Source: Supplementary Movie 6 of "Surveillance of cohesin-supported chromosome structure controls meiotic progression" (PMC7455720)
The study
The authors remove cohesin or synaptonemal complex (SC) proteins from germline nuclei of adult worms and examine chromosome movement and DNA break formation in meiotic prophase.

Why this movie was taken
It is the mutant comparison for a matching movie of a nucleus in which SYP-2, an SC central region protein, was depleted by 2 h of auxin. Here a pachytene nucleus of a live, immobilised syp-2(ok307) mutant, lacking SYP-2 from the start of meiosis, is filmed. PLK-2::GFP (white on grey) is a kinase whose aggregates on the nuclear envelope are used to follow chromosome movement. Single panel; maximum projections of z-planes 1 µm apart. Spheres are software-detected aggregates; lines are their tracks, coloured by speed from violet (0) to red (0.700, unit not printed). Scale bar 0.5 µm. The paper states 5 s intervals over 7 min (85 frames); the printed clock runs only from 0 to 1 min 24 s, apparently 1 s per frame.

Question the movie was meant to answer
How do PLK-2::GFP aggregates behave over time in a nucleus of this mutant, and how fast do any movements occur?

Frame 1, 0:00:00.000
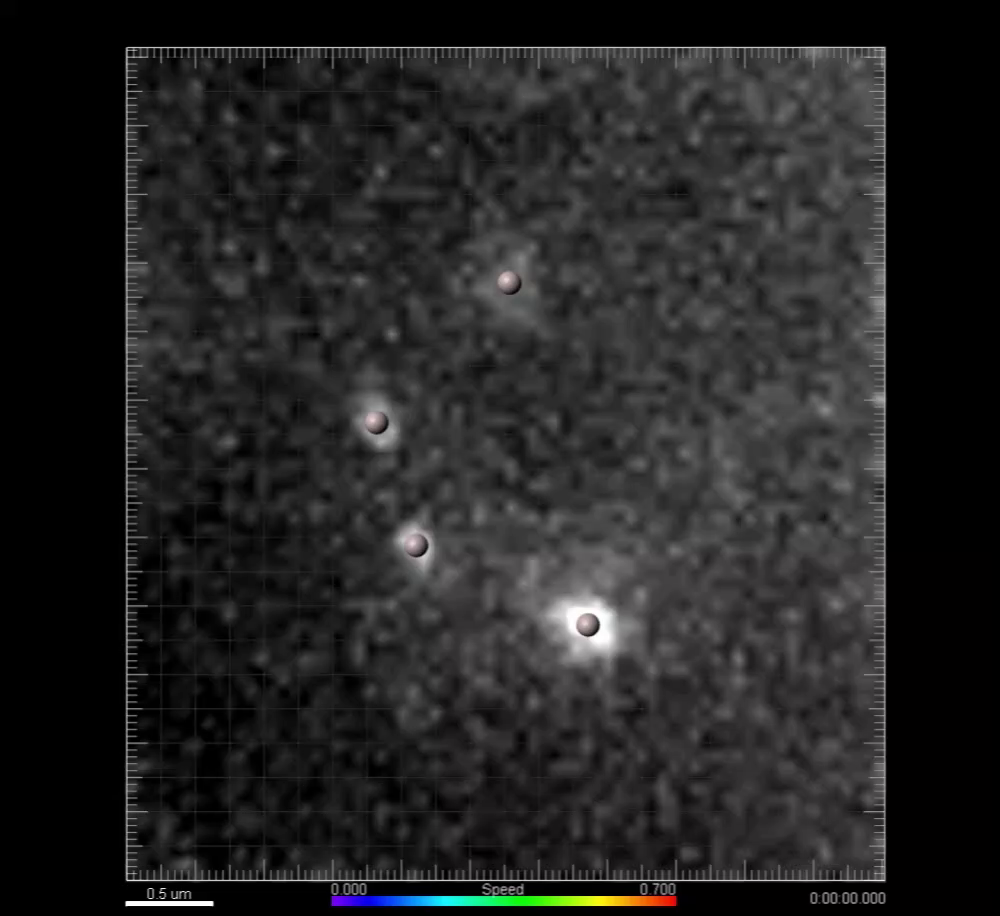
This is the machinery that moves meiotic chromosomes from outside the nucleus. In C. elegans, other work shows that each chromosome carries a pairing centre near one end, where zinc-finger proteins (HIM-8, ZIM-1/2/3) recruit the kinase PLK-2. The pairing centre attaches to SUN-1 and ZYG-12, which span the nuclear envelope and connect it to dynein on cytoplasmic microtubules. Forces passed through this link drag chromosome ends along the envelope, helping homologues to meet and probably testing their matches. Normally the SC then zips the partners together, PLK-2 leaves the pairing centres for the SC, and movement declines. Without SYP-2 the SC never assembles, so the nucleus is expected to keep PLK-2 at its pairing centres and its movement machinery active. The movie tests whether these attachments still move, and how fast.

At the start, this nucleus retains PLK-2 in four detected aggregates: one intense, two smaller ones about 0.7 µm apart, and one faint and diffuse. The intense one may gather several pairing centres, since a worm nucleus has twelve chromosomes, while the faint one may hold less kinase or lie out of focus. The aggregates are separate, spread over about 2 µm of projected envelope. No tracks exist yet, so their mobility is unknown.

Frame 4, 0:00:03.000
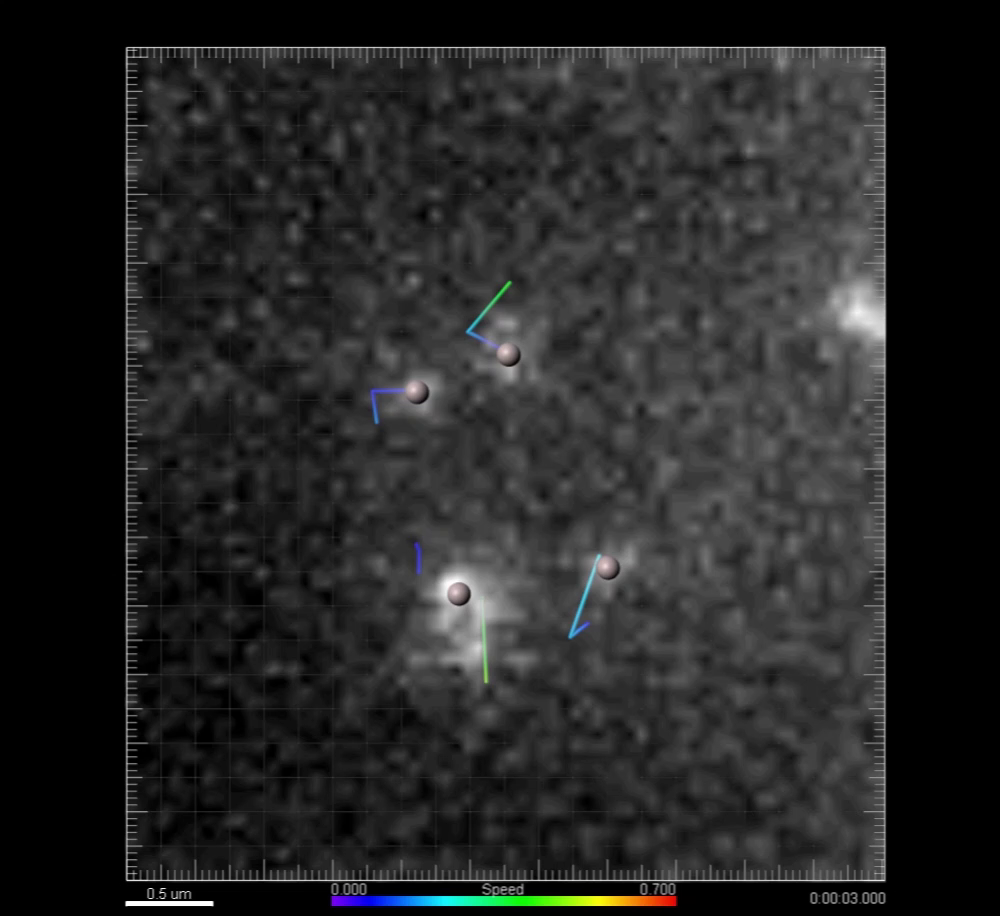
The attachments are mobile, so without SYP-2 the movement machinery is still working in this nucleus. Aggregates step in different directions, which drift of the whole nucleus cannot explain and which fits separate pulls by dynein through SUN-1/ZYG-12. The two aggregates farthest from the intense one halve their separation, from about 1.1 to 0.55 µm, without merging. The intense aggregate first shifts slightly and elongates. One step later the brightest PLK-2 lies about 0.5 µm away, beside where a small aggregate had been, and a dim one sits on the other side.

The simplest reading is that the bright group split, and its larger part moved over and absorbed or hid the small neighbour. The software instead links the dim spot to the original and the bright one to a briefly detected faint spot, so those tracks are doubtful.

Step lengths match the colour scale only at 1 s per frame. At the stated 5 s, the fastest steps are roughly 0.1 µm/s. Bright signal newly appearing at the edge, untracked, may belong to a neighbouring nucleus.

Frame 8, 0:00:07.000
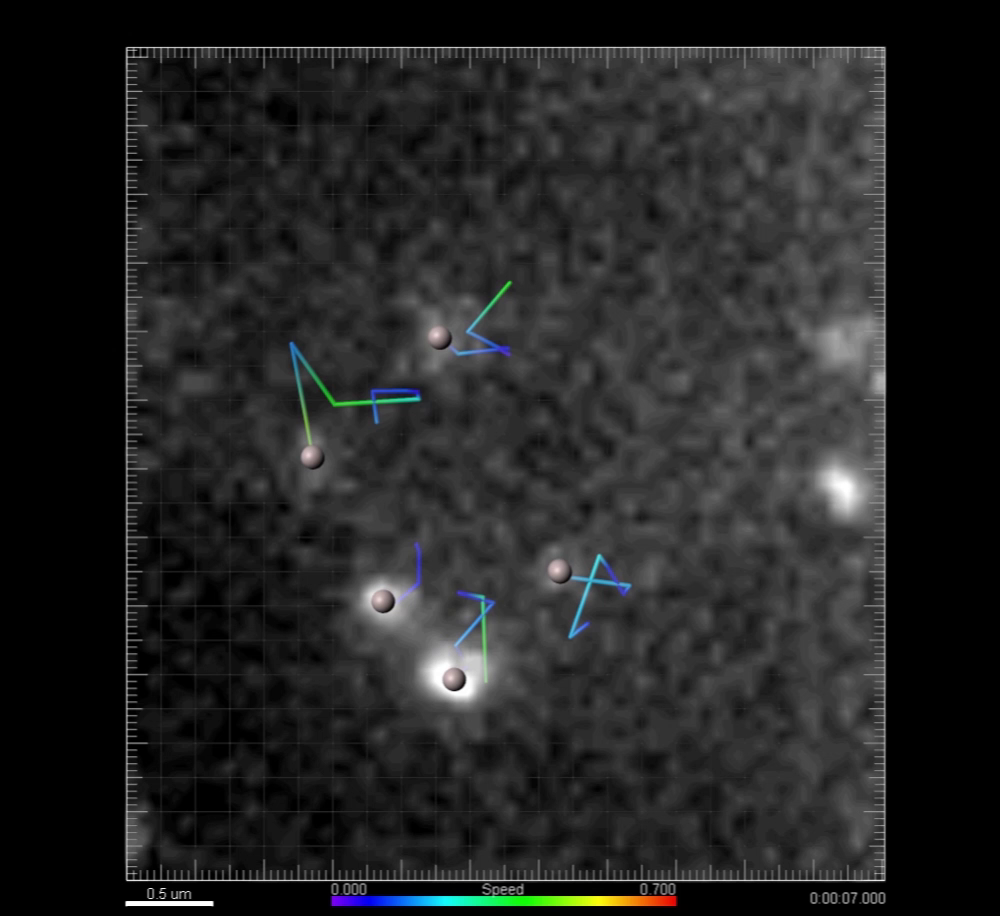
The attachments move in bursts, each on its own schedule. One of the two aggregates that had converged barely moves for a step, then makes three jumps of about 0.5, 0.4 and 0.65 µm, the last turning sharply back, while its neighbour stays almost still during the first. At 5 s per frame the largest is about 0.13 µm/s. Such reversals fit dynein pulling one attachment in changing directions, or recoil of a tethered chromosome, though the last link ends on a much dimmer spot and is less certain. The pair is now about 1 µm apart, so its approach was transient; whether the two are homologues is unknown.

The bright group spreads into a diffuse patch, then resolves into two compact aggregates about 0.6 µm apart. Several pairing centres probably gather and separate here, although motion through focus could contribute. The small neighbour's apparent reappearance makes lasting absorption, suggested earlier, less likely than temporary overlap or clustering.

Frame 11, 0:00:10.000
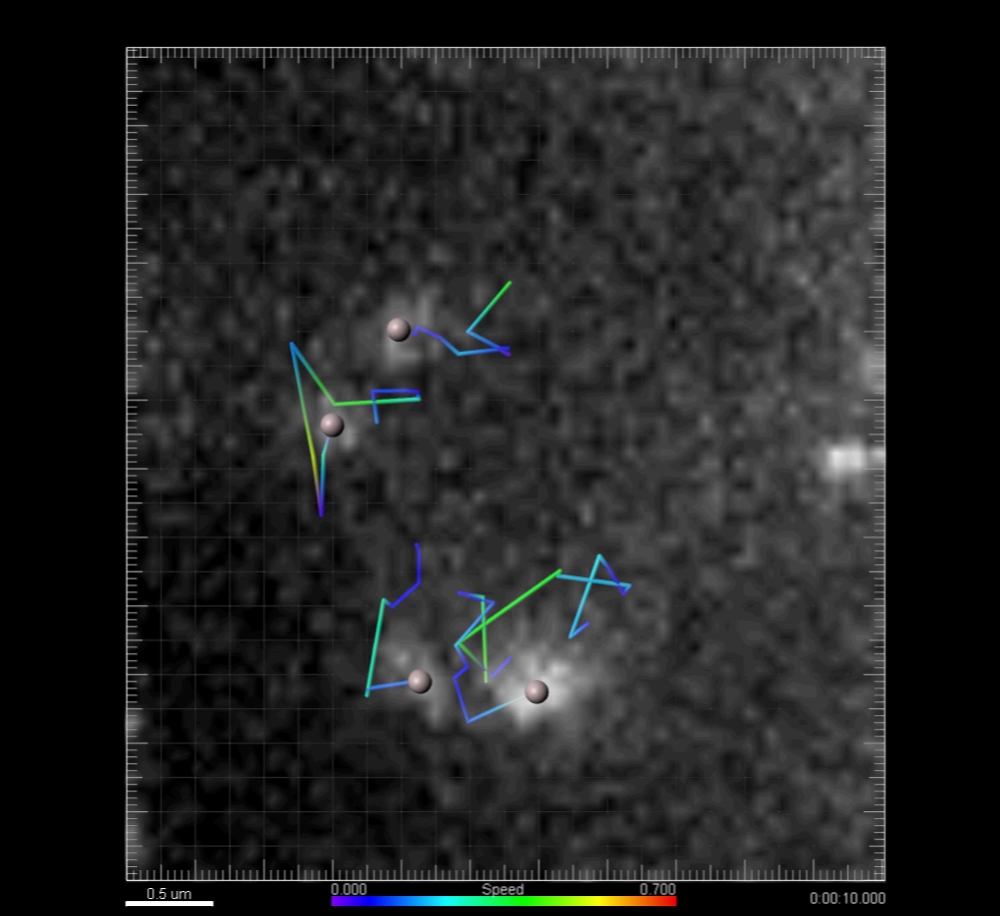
The pairing centres keep gathering and dispersing, consistent with continued search-type movement. Such brief contacts are not by themselves a sign of missing SC: in wild-type early prophase most SUN-1 aggregates that meet also part or exchange within a minute (PMC2991264). The two compact bright aggregates dissolve into one elongated PLK-2 patch between their former sites, with weaker signal nearby. A step later a bright and a smaller aggregate lie about 0.3 µm apart, then they blur into one broad patch. Probably several chromosome ends are pulled together and apart, though motion during the z-stack or out of focus could also spread the signal. The faint aggregate on the far side vanishes from its place. The software links it to the patch by a 0.7 µm jump (about 0.15 µm/s at 5 s per frame), but fading is equally possible.

The farther pair is clearer. One member moves 0.35 µm away, reverses and returns, while its partner creeps, so their gap goes from 1.0 to 1.2 to 0.7 µm. The mobile one brightens on its return, making the previous note's doubtful link more plausible.

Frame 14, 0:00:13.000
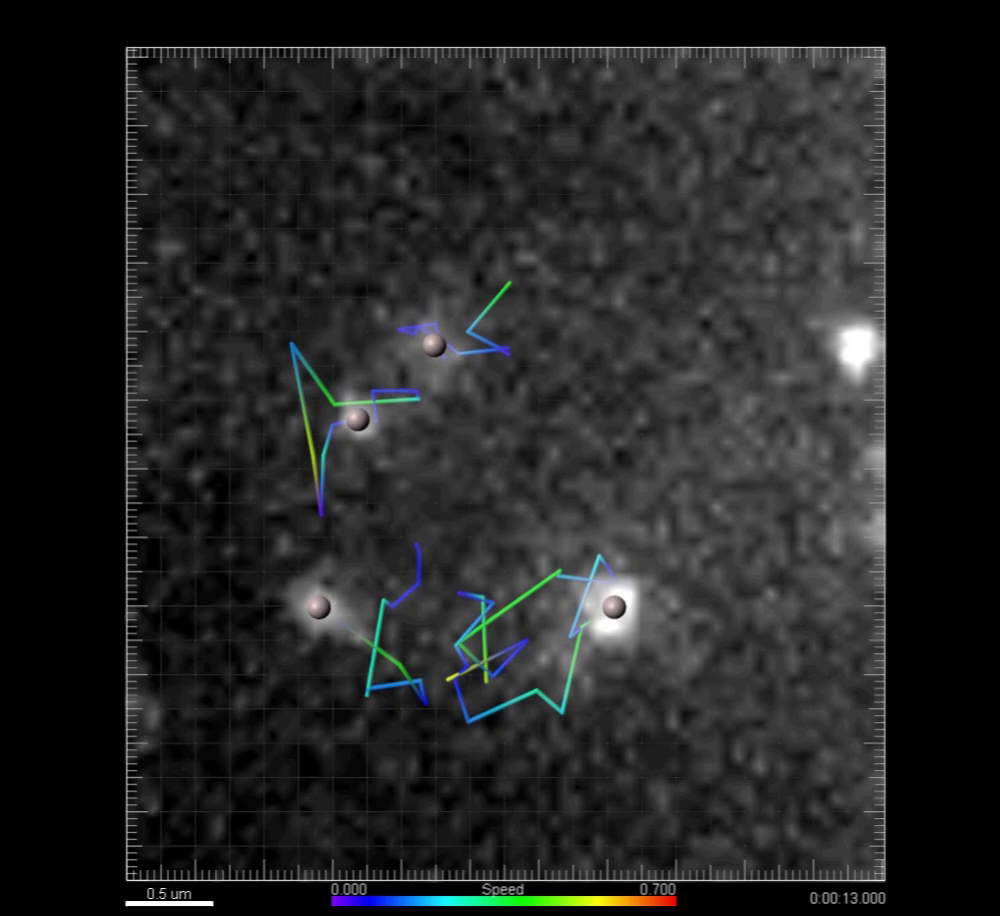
The gathered pairing centres pull apart, so being brought together is not enough to hold these chromosome ends together. The broad PLK-2 patch and the smaller aggregate beside it go from about 0.7 to 1.7 µm apart, leaving in nearly opposite directions, which implies separate forces rather than drift of the whole nucleus. The patch moves about 0.2, 0.5 and 0.2 µm and condenses into one compact, intense spot. That suggests a tight cluster of ends, although a return to focus would also sharpen it; in other work, large SUN-1 patches are likewise taken to hold several chromosome ends and small foci single ones (PMC2991264). The smaller aggregate starts slowly, then jumps 0.57 µm (about 0.11 µm/s at 5 s per frame), leaving a faint tail toward its old place that supports the link. A third, weak detection between them jumps 0.5 µm and disappears; it may be noise.

The farther pair is calm: both members shift 0.15–0.2 µm the same way and stay 0.6–0.7 µm apart. Their chromosomes may be linked, or share a pull, but the interval is too short to tell.

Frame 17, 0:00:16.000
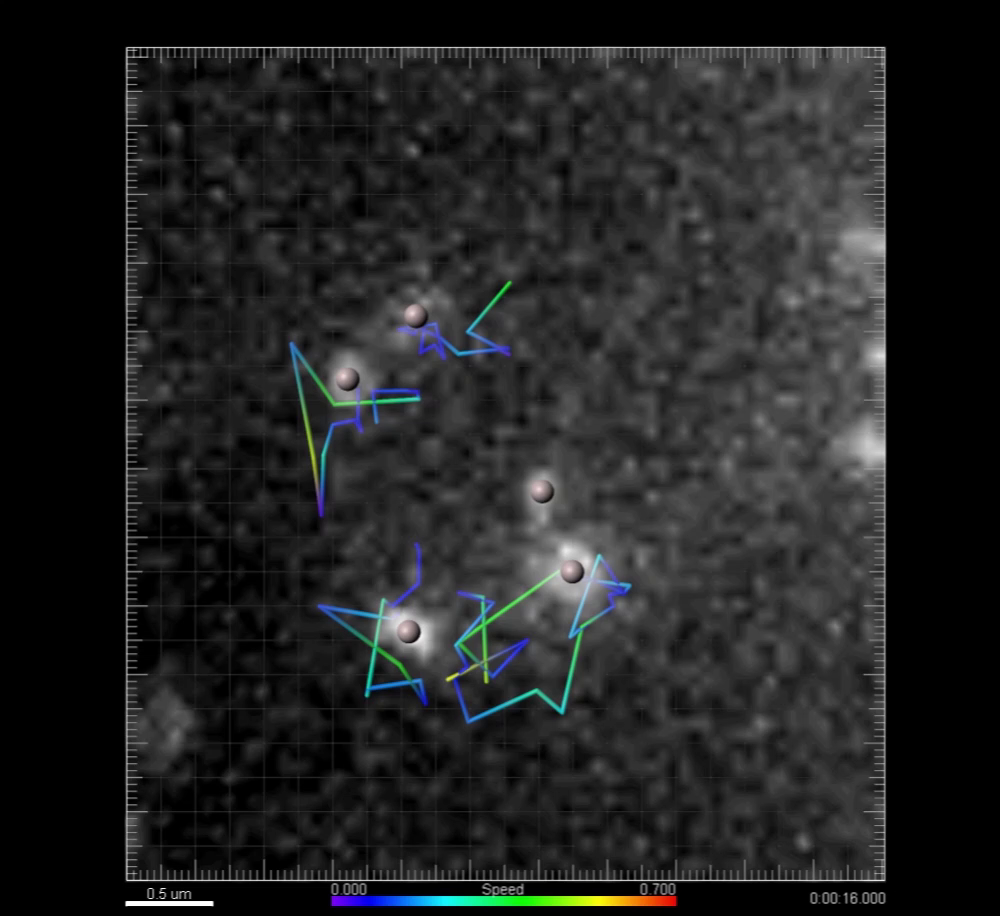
The aggregates that had just been pulled apart are drawn back toward each other, so separation is no more permanent here than gathering. Their gap falls from about 1.7 to 1.0 µm, mostly by two jumps at different times. First the smaller one reverses by 0.43 µm (about 0.09 µm/s at 5 s per frame), then nearly stops while its PLK-2 signal brightens and elongates. Later the intense one, almost still until then, moves 0.3 µm. Such staggered reversals fit intermittent dynein pulling or elastic recoil of the chromosomes.

The intense group also spreads and dims, and a new small aggregate appears 0.75 µm away. It stays put as the group approaches to within 0.5 µm. A pairing centre probably escaped the cluster, though one may instead have come into focus.

The farther pair again moves together, 0.2 µm the same way, away from the others. One leads, then the other, leaving the gap at 0.5 µm. This strengthens the case for a link or shared pull, but does not identify them as homologues.

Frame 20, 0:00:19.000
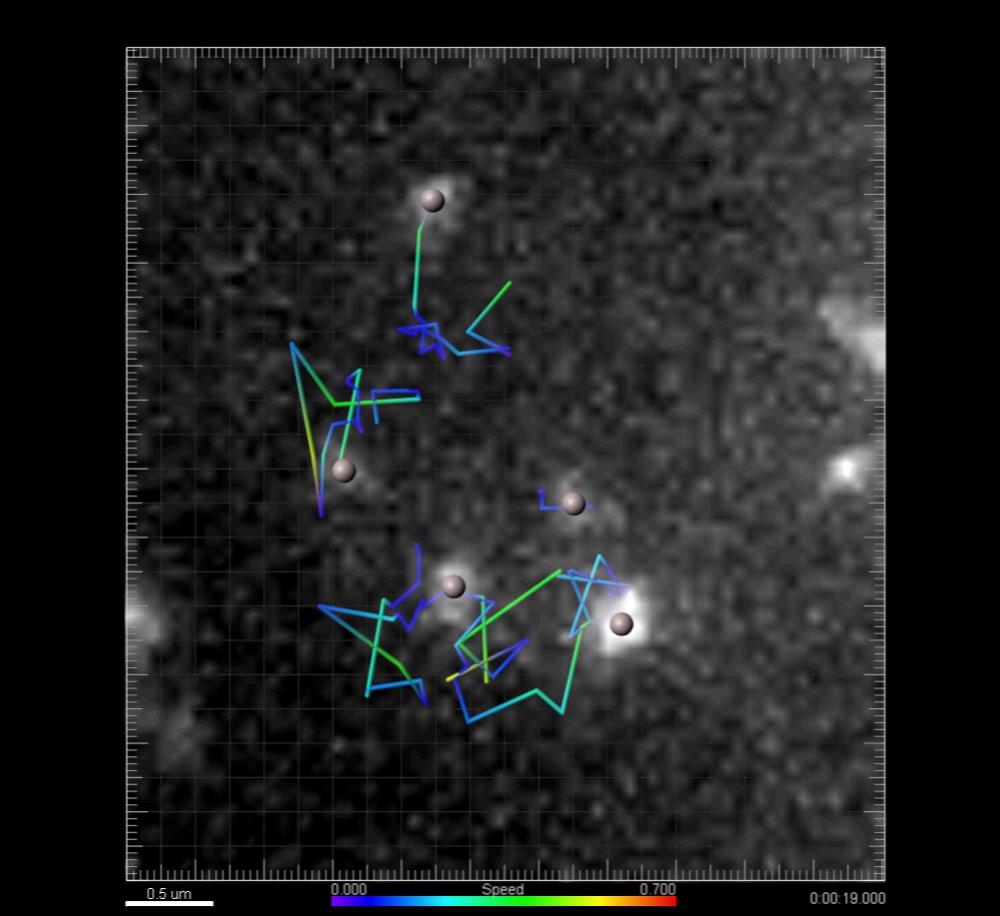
The pair that had travelled together is pulled apart, so whatever coupled its two chromosome ends was not lasting. Both members stay about 0.5 µm apart at first, then jump in nearly opposite directions in the same step, by about 0.4 and 0.6 µm (0.09 and 0.12 µm/s at 5 s per frame). PLK-2 disappears from one old site and nearly so from the other as it appears at both new ones, so these are real displacements, although the second member arrives dimmer. One continues for 0.2 µm while the other stops, leaving a 1.6 µm gap. This weakens the earlier idea of a stable link or shared pull. Separate dynein pulls could break or stretch a weak connection, and without the SC even matched homologues would lack their normal zipper, but their identity remains unknown.

The intense group pauses, moves about 0.3 and then 0.2 µm away from this pair, and again condenses into one bright PLK-2 spot, suggesting tighter clustering or a return to focus. The small neighbour stays separate, now 0.75 µm away and dimmer, which favours a real attachment over noise. The other aggregate moves roughly the same way, keeping the gap near 1.0 µm, so their approach has stalled.

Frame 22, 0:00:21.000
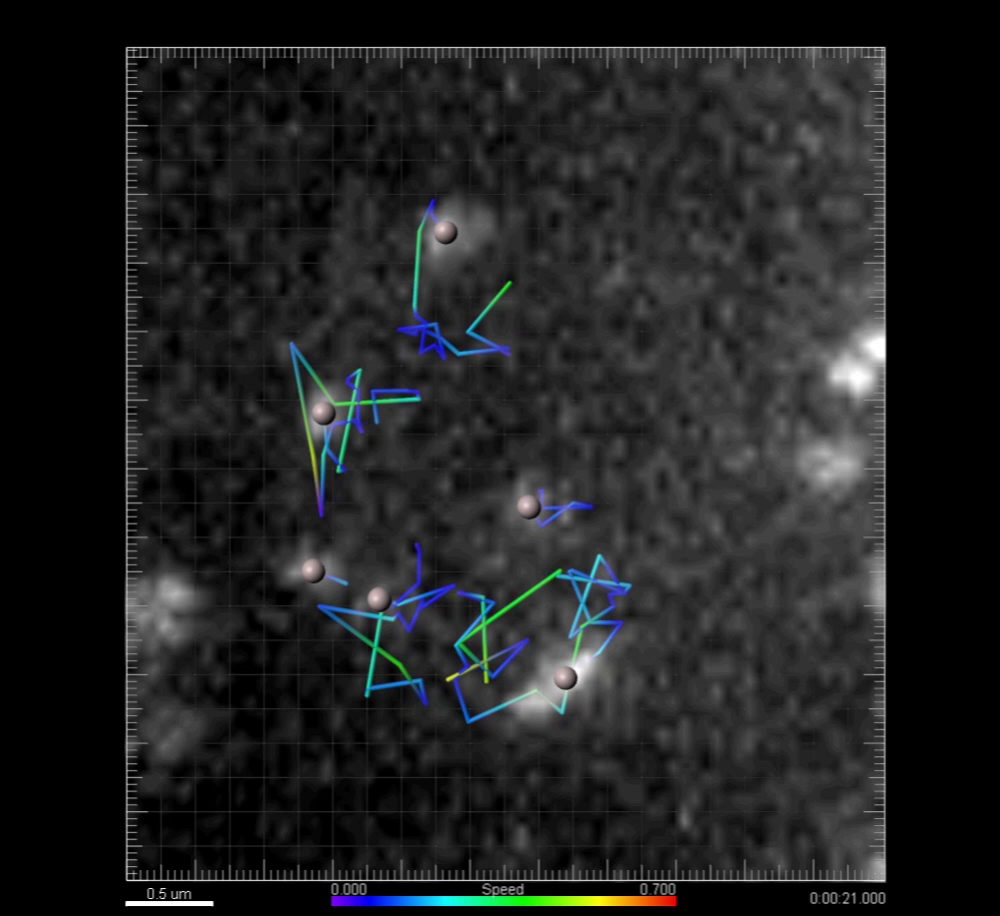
The crowded pairing centres appear to be loosening again, as though their shared bright patch is being stretched rather than held together. The intense group reverses course, moving 0.2 and then 0.25 µm (about 0.05 µm/s at 5 s per frame). It first blurs, then draws out into a two-lobed PLK-2 band over 0.5 µm long, roughly along its path. Chromosome ends being pulled unequally along the envelope would explain this, although movement during the z-stack could lengthen the band. The small neighbour goes its own way, widening the gap from 0.75 to 1.0 µm.

The other nearby aggregate is tracked 0.35 µm away from the group, but its PLK-2 dims sharply while a new spot is detected 0.3 µm beyond and becomes clear. Either this aggregate split, or most of it jumped about 0.6 µm to the new spot (0.12 µm/s) and the software followed a remnant.

The separated pair draws partly back, from 1.6 to 1.25 µm, as both members reverse. This fits elastic recoil or new dynein pulls, so a residual connection remains possible.

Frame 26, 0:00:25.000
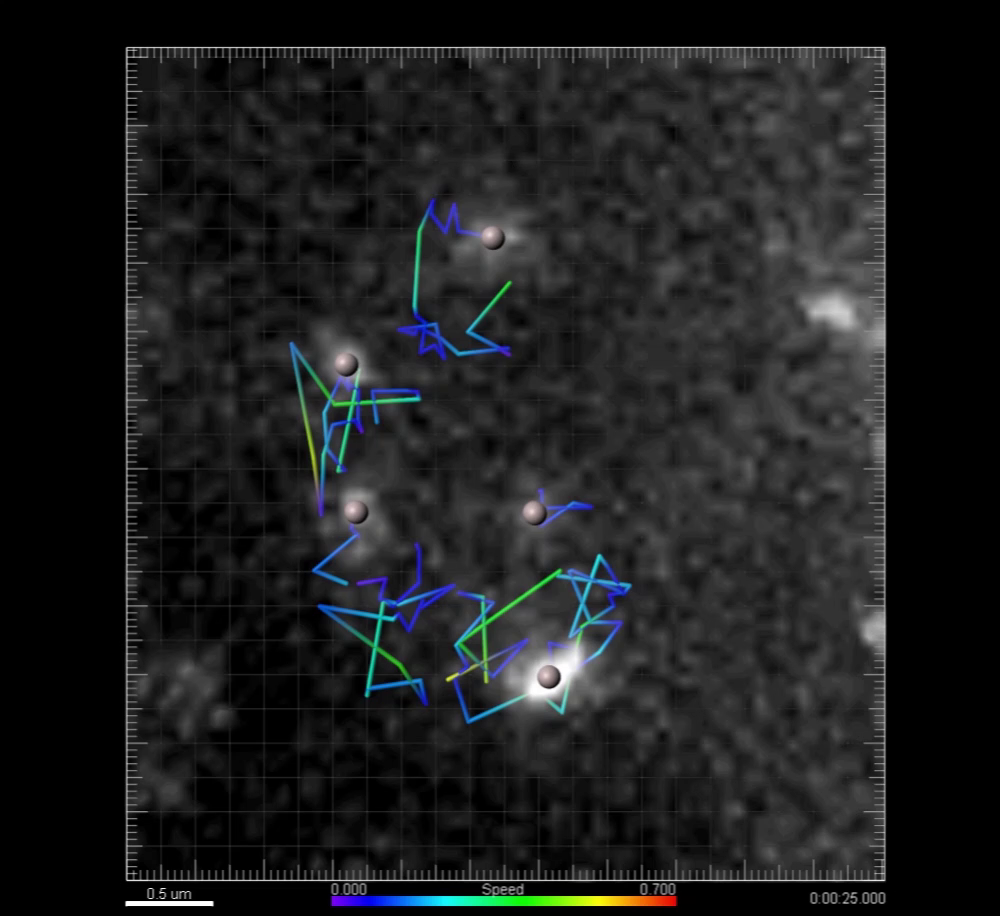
The attachments enter a calmer spell, supporting bursts separated by pauses. In the first step all of them shift roughly the same way, mostly by 0.1–0.25 µm, and two partly return in the next. The whole nucleus probably moved or rotated slightly, so little of this can be credited to separate dynein pulls. Later steps stay below about 0.2 µm (0.04 µm/s at 5 s per frame).

The stretched bright group does not divide. Its PLK-2 band shortens into one intense, slightly elongated patch, ending 0.1 µm from where it began, so the loosening suggested earlier was temporary. These ends may be tethered together without SC, or still crowded by opposing pulls.

The newly resolved spot makes the largest step, 0.33 µm (0.07 µm/s), then slows, while the dim remnant drops out of detection. This favours most of that aggregate having jumped, with the software following leftovers, though a split followed by fading remains possible. The far pair ends 1.1 µm apart, without closing fully.

